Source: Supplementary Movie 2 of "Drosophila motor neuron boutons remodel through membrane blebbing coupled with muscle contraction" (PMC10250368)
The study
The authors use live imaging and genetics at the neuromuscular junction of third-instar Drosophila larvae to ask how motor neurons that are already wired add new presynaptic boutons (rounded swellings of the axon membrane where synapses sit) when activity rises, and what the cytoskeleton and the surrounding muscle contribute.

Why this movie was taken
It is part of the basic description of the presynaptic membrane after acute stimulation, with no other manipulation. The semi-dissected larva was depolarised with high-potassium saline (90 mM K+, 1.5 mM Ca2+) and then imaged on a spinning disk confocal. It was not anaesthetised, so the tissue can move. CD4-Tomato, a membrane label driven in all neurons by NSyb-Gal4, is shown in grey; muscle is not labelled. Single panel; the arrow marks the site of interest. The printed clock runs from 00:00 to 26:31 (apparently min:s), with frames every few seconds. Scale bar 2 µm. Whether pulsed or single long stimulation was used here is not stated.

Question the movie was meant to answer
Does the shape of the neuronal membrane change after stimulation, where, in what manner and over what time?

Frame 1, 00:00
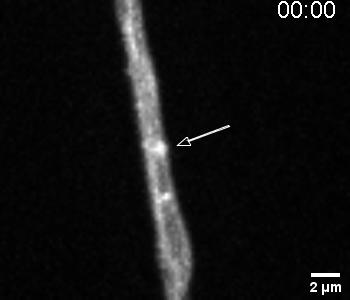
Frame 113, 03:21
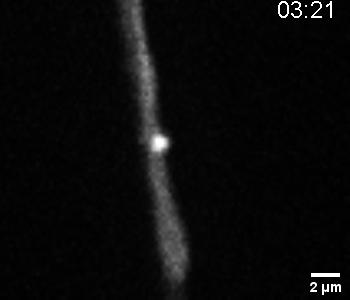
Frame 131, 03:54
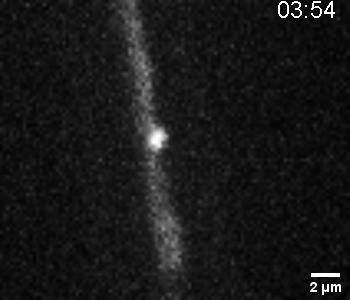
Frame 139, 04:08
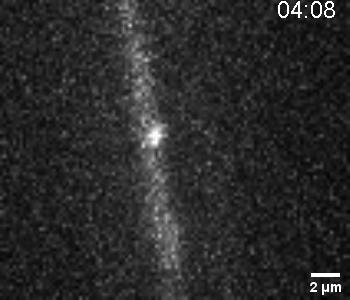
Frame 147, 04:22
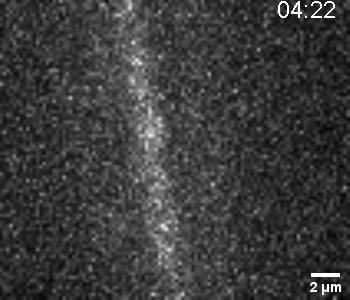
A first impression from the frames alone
A paired transverse mark precedes the bud and stays at its base, as if the bud formed at a ring or boundary in the axon. CD4-Tomato is concentrated at one edge of the axon from 00:00, with a fainter spot at the opposite edge, clear by 03:00 and sharp from about 15:54. The two stay at the same level along the axon, on a line roughly perpendicular to it, about 1 µm apart through inflation and both brief displacements. Two spots facing each other are what an optical section through a collar, septum-like fold or edge of a wrapping would show. The bud grows from only the brighter side. A pre-existing specialised boundary, rather than a random weak point, could therefore set the place of budding. The notes treat the body and spot mainly as separate objects.

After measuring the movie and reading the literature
Two bright spots flank the bud's base
A bright membrane clump marks the place where a new bouton swells from a fly motor axon, and a small bump lies almost opposite it, but no band joining the two could be found and a similar pair further along the axon made no bud.

What cannot be tested comes first: there is no z-stack, no marker for glia, actin or muscle, and only one site in one larva. So the three-dimensional shape of the mark, what it is made of and whether it causes budding are all unknown.

What is seen is a bright clump of labelled membrane at one edge of the axon from the first frame, and a bud that later swells there. A fainter spot on the other edge is real: it exceeds all controls in 14 of 14 averaged windows and is visible in the published figure. Its centre is offset about 0.4 µm along the axon from the centre of the clump, although the clump is long and its upper end is nearly level with the spot in 5 of 6 windows.

The ring idea needs a link between the two. None was found. In 6 of 6 windows the space between them was no brighter at the spot's level than at the mirror level beyond 0.05 axon units, while a synthetic band of 0.2 gave 0.163. Three windows were slightly positive, two by more than their standard error allows by chance alone, but no more than ordinary variation along the axon. As focus drifted off near 3 min, no bar appeared, with one of nine samples higher at the spot's level; this test is weak because the clump's glow spreads.

The pairing is also not distinctive. A second left-edge spot about 5.45 µm away has a right-edge partner 0.21-0.34 µm from its level in 5 of 6 windows, yet forms no bud in the movie; a random level has a left spot within 0.45 µm with probability 0.13-0.20. The spot by the bud is the stronger, so this may overstate chance. No pair was seen by eye in 0 of 5 other movies, only 2 of which could show one. In Movie 1, the only one with a clear early clump, it ends up inside the new bouton, unlike a fixed boundary.

The best reading is a membrane-rich body plus a separate knob (about 75%). The stable offset and the aligned upper end count against it, but do not require a ring. A faint or tilted collar is not excluded.

The source paper already describes bright membrane puncta at the base of new boutons, and actin and myosin puncta in 26% and about 35% of events. What is left is an unremarked opposite spot, at a rare kind of site: 4% of 46 boutons came from axons.

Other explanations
1. Complete ring, collar or septum at the bud site: about 5%. For: opposite marks before the bud; body's upper end level with the spot. Against: 6 of 6 windows without a band, none during focus loss. Not excluded: a band weaker than about 0.1 axon units, a band hidden in the body's glow, or a thin tilted collar in one section.
2. Glial sheath edge or muscle contact touching both sides: about 7%. For: could mark both edges without a band. Against: the label is neuronal and the outline bulges, not narrows, at the spot. Glia and muscle unlabelled: untested.
3. Two-sided weak site with a failed left bud: about 10%. For: the left knob becomes more prominent as the bud grows. Against: it never inflates (0 of 1), and a similar knob lies at -5.45 µm.
4. Noise, compression or display artefact: about 3%. Against: 14 of 14 windows above control; visible in published Fig. 1b. Display scaling may exaggerate late sharpness.
5. Two bundled neurites rather than one axon: a variant of the best explanation. Late frames show two lines with a dark gap; the two edges of a single axon would look the same. Cannot tell.

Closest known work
Nearest: PMC10250368 (source; opened, beginning and passages): same movie, bright membrane punctum at the base of new boutons, with actin and MyoII puncta that can precede budding. Left over: only the opposite left-edge spot, shown in Fig. 1b but not described in the passages read, and a similar pair elsewhere does not bud. PMC6709223 (passages opened): rapid budding of vesicle-filled boutons in the same preparation; no paired mark in those passages. Openings only: PMC7105375 and PMC13553066, axonal actomyosin rings and spectrin gaps, not linked there to budding; PMC6056535, cortical actin preventing tension-induced blebbing. Checks gave no title or opening on bouton budding at a membrane ring.

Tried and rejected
Single-frame tracking of spot and body: frame-to-frame correlation -0.08, but body positions jumped along its clipped profile and a distant landmark gave equally low values (0.11, 0.05), so no conclusion. Brightness over time: rejected for clipping and per-frame scaling. Two-dimensional blob census: too many weak edge peaks; replaced by peaks along each edge. Contour bulge census: dominated by the lower swelling in most windows, so the spot's bulge is not exceptional by rank. Repeated frames: 0 exact duplicates among 443. Defocus band test: mirror values are contaminated by the enlarged glow of the body, so it is weak evidence.

